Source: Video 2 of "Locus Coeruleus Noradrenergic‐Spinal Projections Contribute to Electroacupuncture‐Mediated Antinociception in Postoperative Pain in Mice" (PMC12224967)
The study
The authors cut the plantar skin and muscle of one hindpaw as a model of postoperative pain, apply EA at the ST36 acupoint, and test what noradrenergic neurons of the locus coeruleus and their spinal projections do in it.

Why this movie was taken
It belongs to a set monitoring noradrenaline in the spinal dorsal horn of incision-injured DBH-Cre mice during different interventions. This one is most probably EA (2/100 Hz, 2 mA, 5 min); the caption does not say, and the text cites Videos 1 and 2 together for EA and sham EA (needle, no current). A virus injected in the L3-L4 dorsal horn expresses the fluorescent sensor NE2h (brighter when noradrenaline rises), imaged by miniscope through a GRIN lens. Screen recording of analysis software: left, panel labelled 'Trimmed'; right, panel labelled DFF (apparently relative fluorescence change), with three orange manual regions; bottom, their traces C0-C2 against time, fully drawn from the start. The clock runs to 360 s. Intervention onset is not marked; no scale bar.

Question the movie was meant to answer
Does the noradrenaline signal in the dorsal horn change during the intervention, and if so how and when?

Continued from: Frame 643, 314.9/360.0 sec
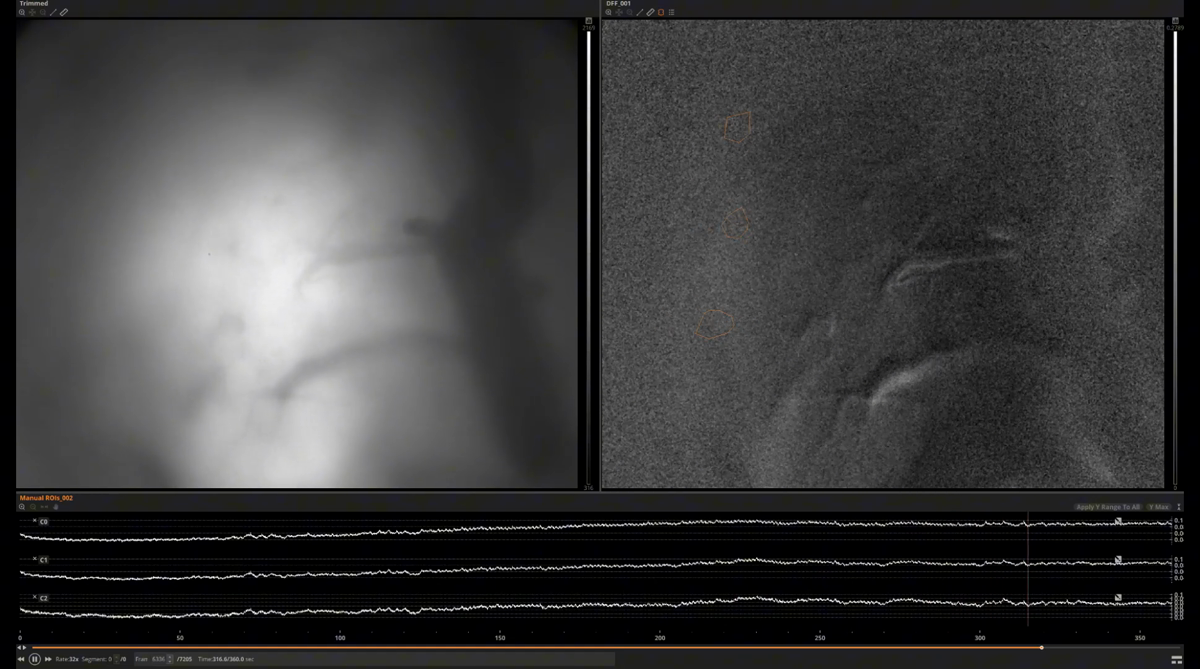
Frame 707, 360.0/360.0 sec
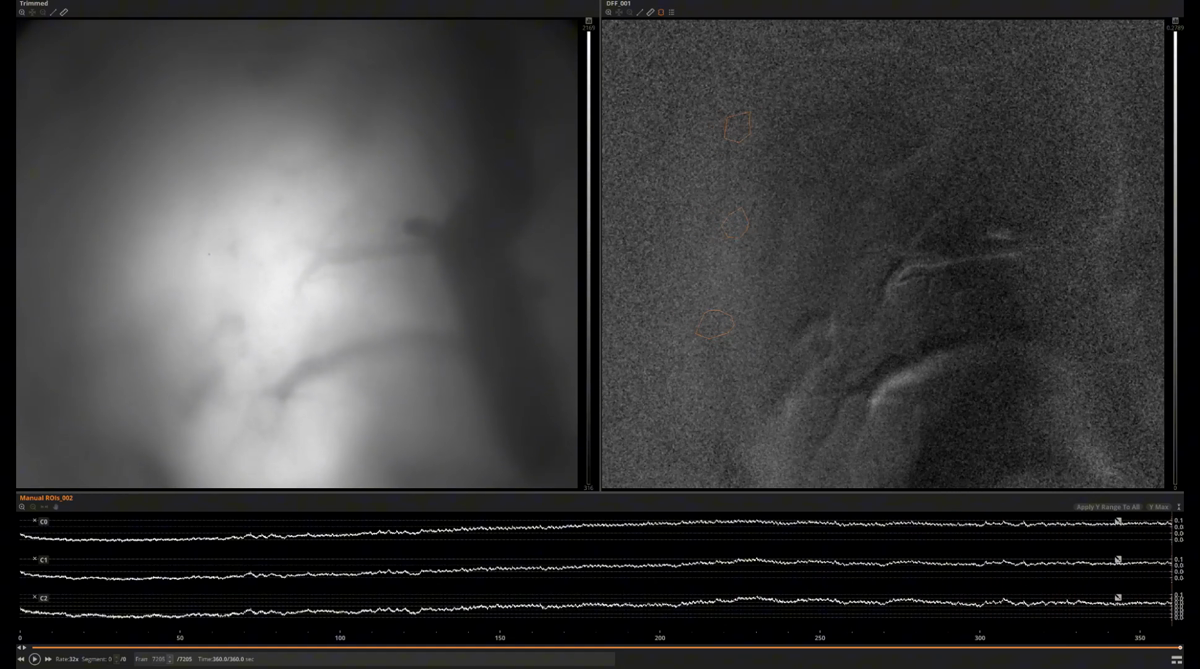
Dorsal horn noradrenaline probably stays on its raised plateau to the end. From 315 to 360 s, all three regional NE2h traces run nearly level, with only small ripples and no decline. If that level is noradrenaline, locus coeruleus terminals must still be releasing it about as fast as reuptake and diffusion remove it. A 5 min intervention ending at 300 s would now leave a minute without any off-response, several times the decay constant reported for NE2h signals elsewhere; one starting near 60 s would end with the recording, so its off phase was never sampled.

The rise is not universal. The flank stays about 5-6% above the trough and the sensor-rich core about 3.5%, while the large vessel, where blood carries no sensor, keeps about 2%, probably scattered light. The patch in the angle beside that vessel ends about 6% below its trough level, and the tissue between the two branches falls slightly below it too. The tissue remains displaced, so vessel shadow, focus or blood volume probably shapes this side of the field.

Overall, the signal climbs slowly from about 60 s to a plateau by about 230 s. This fits tonic recruitment during EA, but without a marked onset its timing cannot be tied to the current.

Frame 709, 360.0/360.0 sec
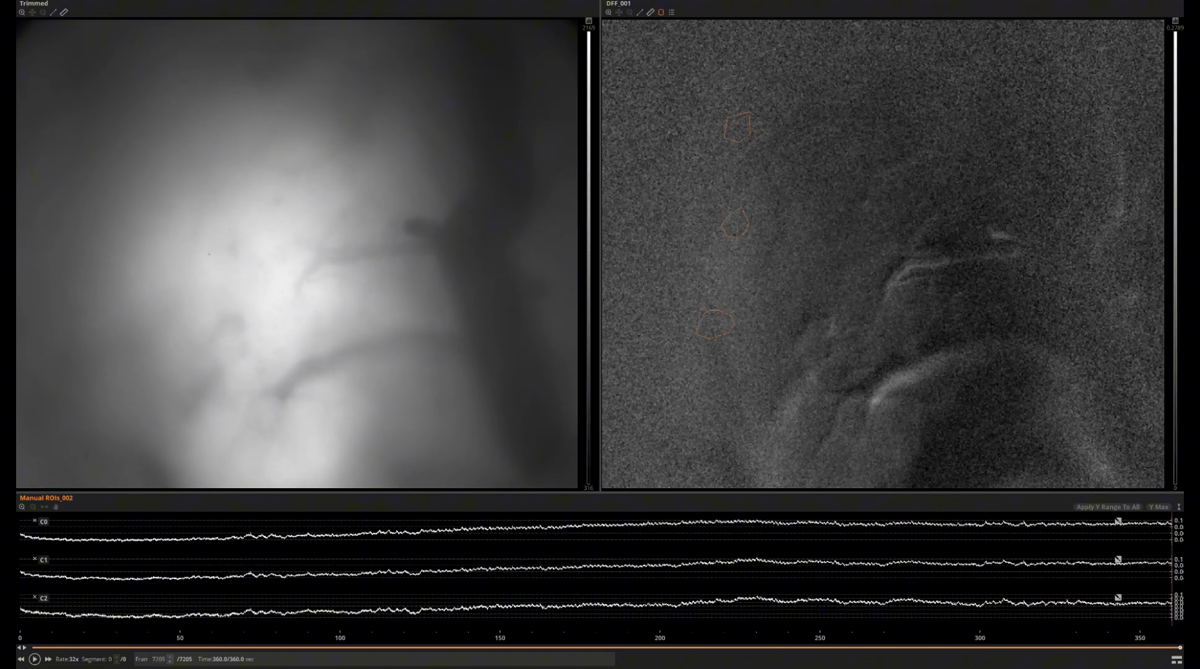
Dorsal horn noradrenaline shows no further change. The recording has reached its end, the clock stays at 360.0 s, and the three regional NE2h traces finish level on the raised plateau. No new phase of release or clearance can be read from this pair of frames.

The only differences lie along the vessels: the outer stretch of the upper branch's bright edge weakens, while the lower branch keeps its bright band with a dark border. These differences are no larger than the flicker seen throughout, so they probably reflect slight tissue motion, such as breathing or pulsation, rather than noradrenaline.

The main conclusion stands: the signal rises over minutes and is sustained, as tonic descending release would produce. The paper's sham EA recording drifts slightly downward instead, which argues against needle insertion or imaging alone always producing such a rise. It comes from another field, however, so slow changes in focus or blood volume remain possible here. Separating these would need a marked onset, and ideally a noradrenaline-insensitive control sensor or an adrenergic blocker that silences NE2h.

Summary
Locus coeruleus axons descend to the lumbar dorsal horn and release noradrenaline, largely by diffuse transmission. In other work, it acts on α2 receptors to restrain nociceptor terminals and dorsal horn neurons. Here NE2h, expressed in neurons, reports the extracellular transmitter across a population during EA at ST36, without resolving single cells.

The three regional signals dip together over the first 20 s and lie in a shallow trough until about 50 s. They turn upward near 60 s, regain their starting level only between about 100 and 115 s, climb in small steps to a crest near 230 s, roughly 5-7% above the trough, and then hold a raised plateau to 360 s. The top region keeps about 90% of its peak gain and the lowest about three quarters. No sharp burst or off-response appears.

If this is noradrenaline, tonic release probably rose slightly above reuptake and diffusion until the two balanced again. Meanwhile the tissue moved by about a tenth of the lower branch's width and stayed displaced, sliding sideways just before the crest, so movement, focus and blood volume contribute to some extent.

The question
Yes, the NE2h signal changes: it dips early, rises gradually in all three regions from about 60 s, crests near 230 s and stays high to the end. The traces show this best. Comparing DFF at the opening and 71.9 s with 175.9, 268.6 and 360.0 s shows the flank around the regions brightening.

A slow rise in dorsal horn noradrenaline is the reading that fits the study's idea, and bleaching cannot produce a rise. The paper's companion recordings point the same way: NE2h drifts slightly down during sham EA, falls when locus coeruleus neurons are silenced during EA, and climbs steadily when they are driven by light. Each is a single example from another field, and bleaching could add to the falls. In-plane movement could supply up to about a third of the rise in the upper two regions and little in the lowest; focus and blood volume remain open, since blood absorption changes fluorescence even from plain GFP (PMC12119086). EA onset is unmarked, so the timing cannot be tied to the current.

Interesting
First, the signal builds over nearly three minutes and then persists. This could mean tonic recruitment, or slowly weakening reuptake or autoreceptor restraint. Elsewhere NE2h transients decay over 15-20 s (PMC10162360), so a plateau lasting two minutes suggests continuing release. Confidence is moderate at most. Marked onset, a longer off period, and reuptake or α2 blockade would test it, with a noradrenaline-insensitive sensor as control.

Second, the rise is broad but uneven: the flank and the sensor-rich core both brighten, the core somewhat less, while a patch beside the large vessel brightens until about 210 s and then dims to about 6% below its trough level. Release or clearance could differ between dorsal horn territories, but scattered light at the dim margin and vessel shadow or focus near the vein are at least as likely. Regions placed across the core, patch and vessel, plus axon histology, would test this.

Third, vessel edges and the folds around the notch change as the signal rises, and a ripple a little slower than one beat per second becomes regular after about 125 s. Noradrenaline can constrict vessels, so calibre could change, but the measured displacement explains most edges and the ripple is probably breathing or other rhythmic movement. Confidence in a vascular response is low. Motion-corrected imaging with a labelled plasma dye would separate them.

